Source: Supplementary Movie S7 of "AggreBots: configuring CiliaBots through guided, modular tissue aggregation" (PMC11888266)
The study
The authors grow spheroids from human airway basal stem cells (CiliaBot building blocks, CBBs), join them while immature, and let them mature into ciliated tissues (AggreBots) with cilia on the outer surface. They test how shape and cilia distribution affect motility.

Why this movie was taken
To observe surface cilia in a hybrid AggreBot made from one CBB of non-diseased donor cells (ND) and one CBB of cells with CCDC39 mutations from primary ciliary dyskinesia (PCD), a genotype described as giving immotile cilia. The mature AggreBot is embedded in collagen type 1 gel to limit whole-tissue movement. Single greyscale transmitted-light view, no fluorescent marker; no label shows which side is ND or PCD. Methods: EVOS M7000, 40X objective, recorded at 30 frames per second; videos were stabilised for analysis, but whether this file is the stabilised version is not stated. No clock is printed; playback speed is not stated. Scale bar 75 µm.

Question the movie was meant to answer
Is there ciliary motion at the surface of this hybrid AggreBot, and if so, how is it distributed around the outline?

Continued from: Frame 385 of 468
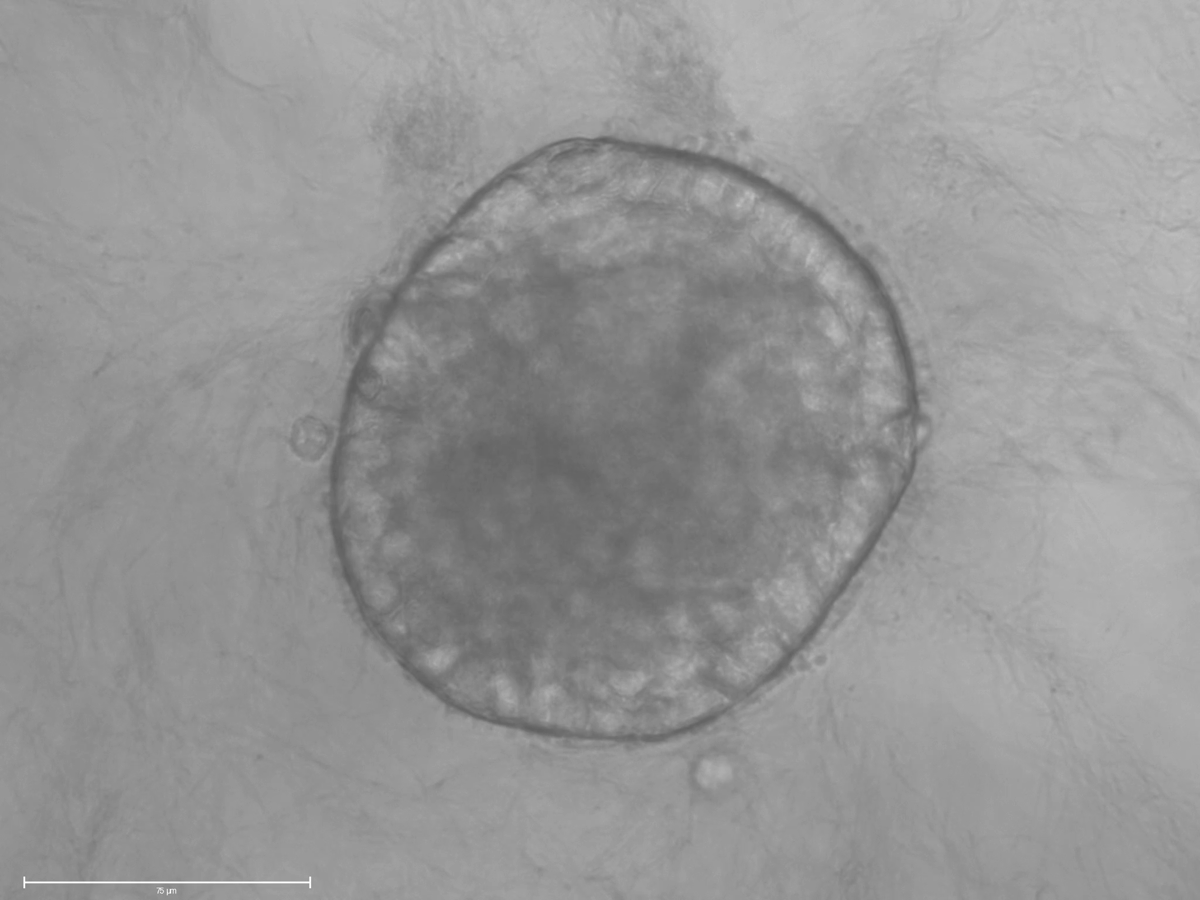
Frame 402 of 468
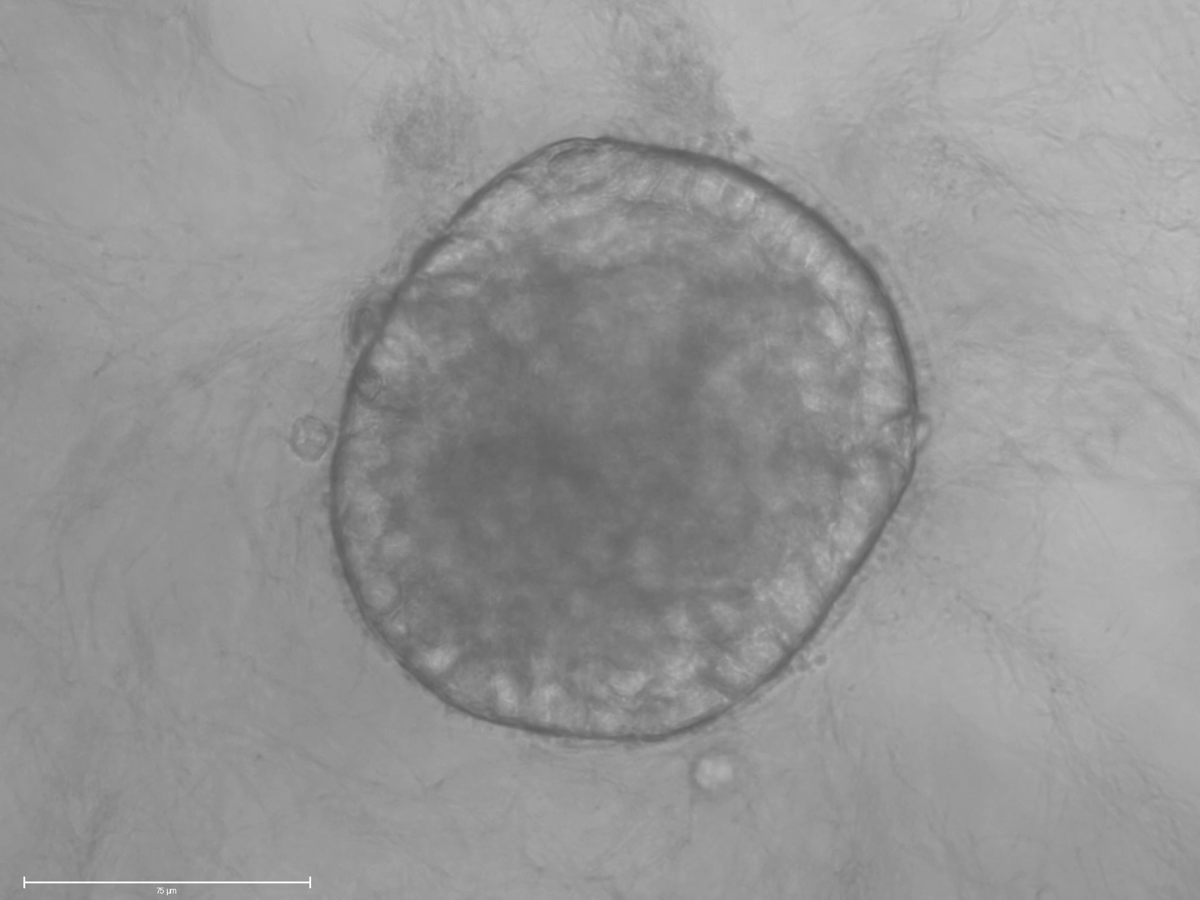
The AggreBot keeps beating both at its rim and over part of its core for a little more than half a second, if the recording rate was kept. The rim fringe completes three or four strokes at 5–7 per second along its usual arcs. The shading of the upper core, toward the crown, rises and falls about 4 times per second, while the lower core changes only about as much as empty gel.

The core shimmer is thus ciliary rather than noise. Light crossing the body passes through its top and bottom surfaces, so cilia beating face-on there would modulate it. A lumen inside the tissue with trapped cilia would do the same, and the depth cannot be read from this view. Cilia pressed into gel against the flat faces might beat more slowly than those at the rim because of their load, which would fit the lower rate, but this is a guess.

The shimmer falls on the side of the beating rim, which strengthens the picture of one motile and one silent territory.

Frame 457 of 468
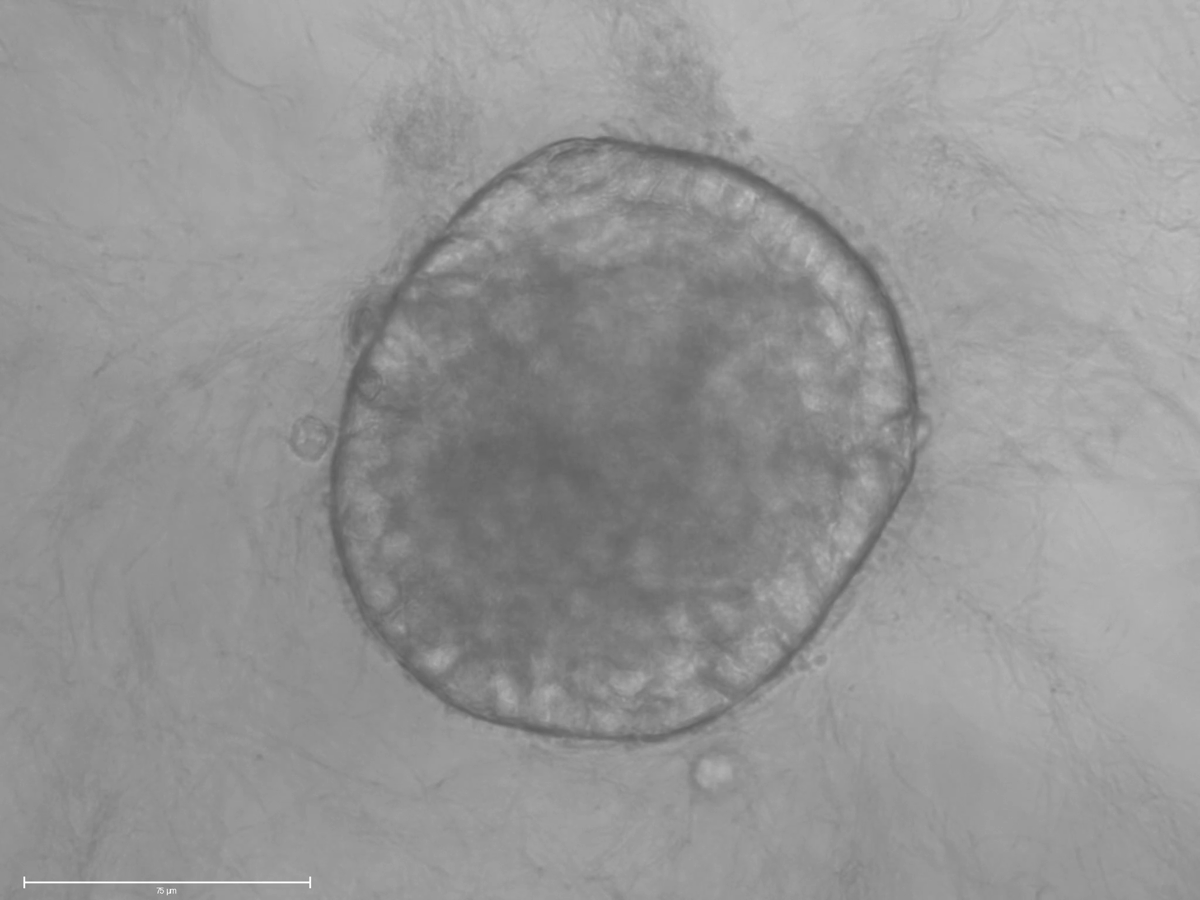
The AggreBot's cilia beat on for about 1.8 more seconds, if the recording rate was kept, at 5–7 per second and on the same half of the outline as at the start. After roughly 15 seconds the borders of the motile arcs have not moved: one lies some 50 µm below the notch, the other beside a clump of cells attached to the upper part of the opposite flank. Borders this stable fit a boundary between cells of different type, since fluctuating signalling or local mucus would be more likely to shift them.

The body has still not turned, contracted or swum. Collagen is the main reason, but stroke direction may matter too: in other airway tissue, net flow depends on cells aligning their basal bodies, and here neighbouring tufts are out of phase within a few micrometres. Freed from gel, cilia on one half only would push unevenly, so one would expect a curved path. The silent half would add drag but no thrust.

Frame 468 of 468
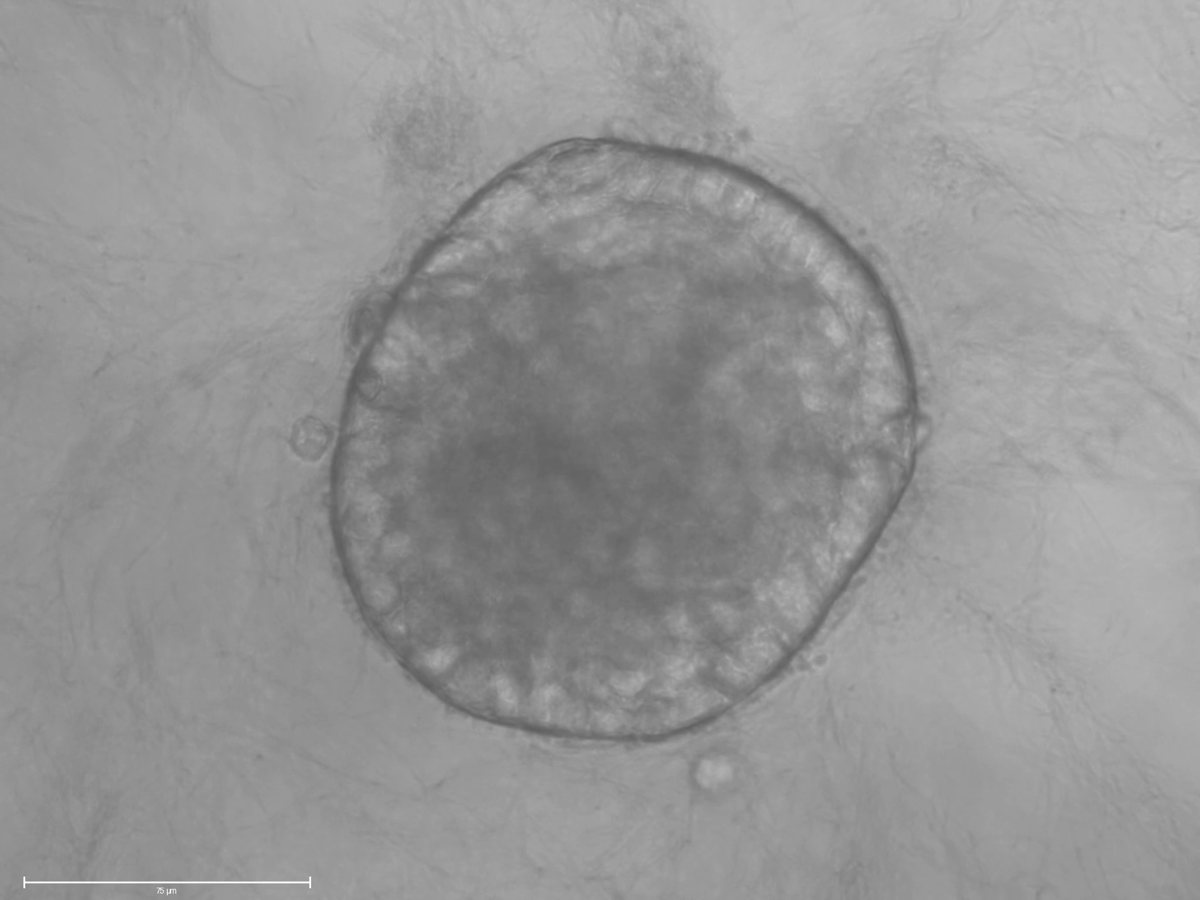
The AggreBot ends the movie as it began, anchored in collagen with cilia beating on about half of its outline. In this last third of a second or so, at the recording rate, the crown tuft darkens the edge, clears it and darkens it again two or three times, so the dark marks at the end are one phase of the stroke. A granule beside the upper flank is rocked by close to 1 µm and remains tethered. The rim cells, the notch and its attached cell keep their places.

The movie's question can be answered in part: surface cilia do beat, from the crown along the upper flank to beyond the notch and on the shoulder beyond the crown, while the opposite flank and lower side do not visibly move. An even split is what one healthy and one immotile building block would give if their cells stayed apart after fusion. No label proves which side is which, and a stretch with few cilia would also look silent.

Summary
This AggreBot is a fused airway epithelium with its apical surface facing outward into collagen. In healthy cilia, dynein arms slide microtubule doublets and the axoneme turns that sliding into a beat. Loss of CCDC39 disrupts the spacing of inner dynein arms and nexin links, so mutant cilia can grow but not beat effectively.

Over 468 frames (about 15.6 s if the recording rate was kept), cilia beat throughout on about half of the outline while the body stayed anchored, without visible contraction, rotation or surface flow. The beat recurs at about 7 per second at the crown and 5–7 elsewhere. A crown tuft can be followed through repeated strokes (frames 229–261), reappearing about every four frames. A granule beside the upper flank is rocked by about 1 µm but never carried off, so the matrix or mucus tethers it. The upper core shimmers about 4 times per second; the lower core does not.

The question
Yes, there is ciliary motion, and it is confined. It runs about 185 µm from the crown along the upper flank, past the notch and some 50 µm beyond, plus about 40 µm on the shoulder beyond the crown, with a weakly moving gap between them. Together these make about 45–50% of the outline. The remaining arc of about 225 µm, on the opposite flank and lower side, changes no more than cell-free gel, though its edge is equally sharp. The pattern is the same in every interval from frame 1 to 468.

In the paper's companion movies, beating covers roughly 70% of the outline with two ND and one PCD block, and roughly a third with one ND and two PCD. The beating share therefore follows the ND share, which strongly suggests that the still arc is the CCDC39-mutant tissue. It remains an inference: no donor label is present, the fractions depend somewhat on the threshold used, each composition is one example, and cilia too few or twitching too finely to see would also look still.

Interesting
1. The beating border is sharp and stable: motion falls to gel level within a few micrometres on either side of the still arc. One border lies beside a clump of cells attached to the outline; the notch, by contrast, lies inside the beating arc and is unlikely to be the ND–CCDC39 junction. Confidence is high in the border, moderate in its meaning. Labelling one donor before fusion would test whether cells intermix there.

2. The upper core beats at about 4 per second, slower than the rim. It could be cilia on the faces toward or away from the lens, loaded by gel, or cilia in an internal lumen. Confidence in the rhythm is high, in its source low. Focusing through the depth, or acetylated tubulin staining of sections, would tell.

3. Neighbouring tufts fall out of phase within a few micrometres, and no wave runs along the arc. Collagen may break up coordination, or basal bodies may never have aligned. Confidence in the cause is low. Imaging at a higher frame rate before and after embedding, with staining for basal-foot orientation, would separate these.

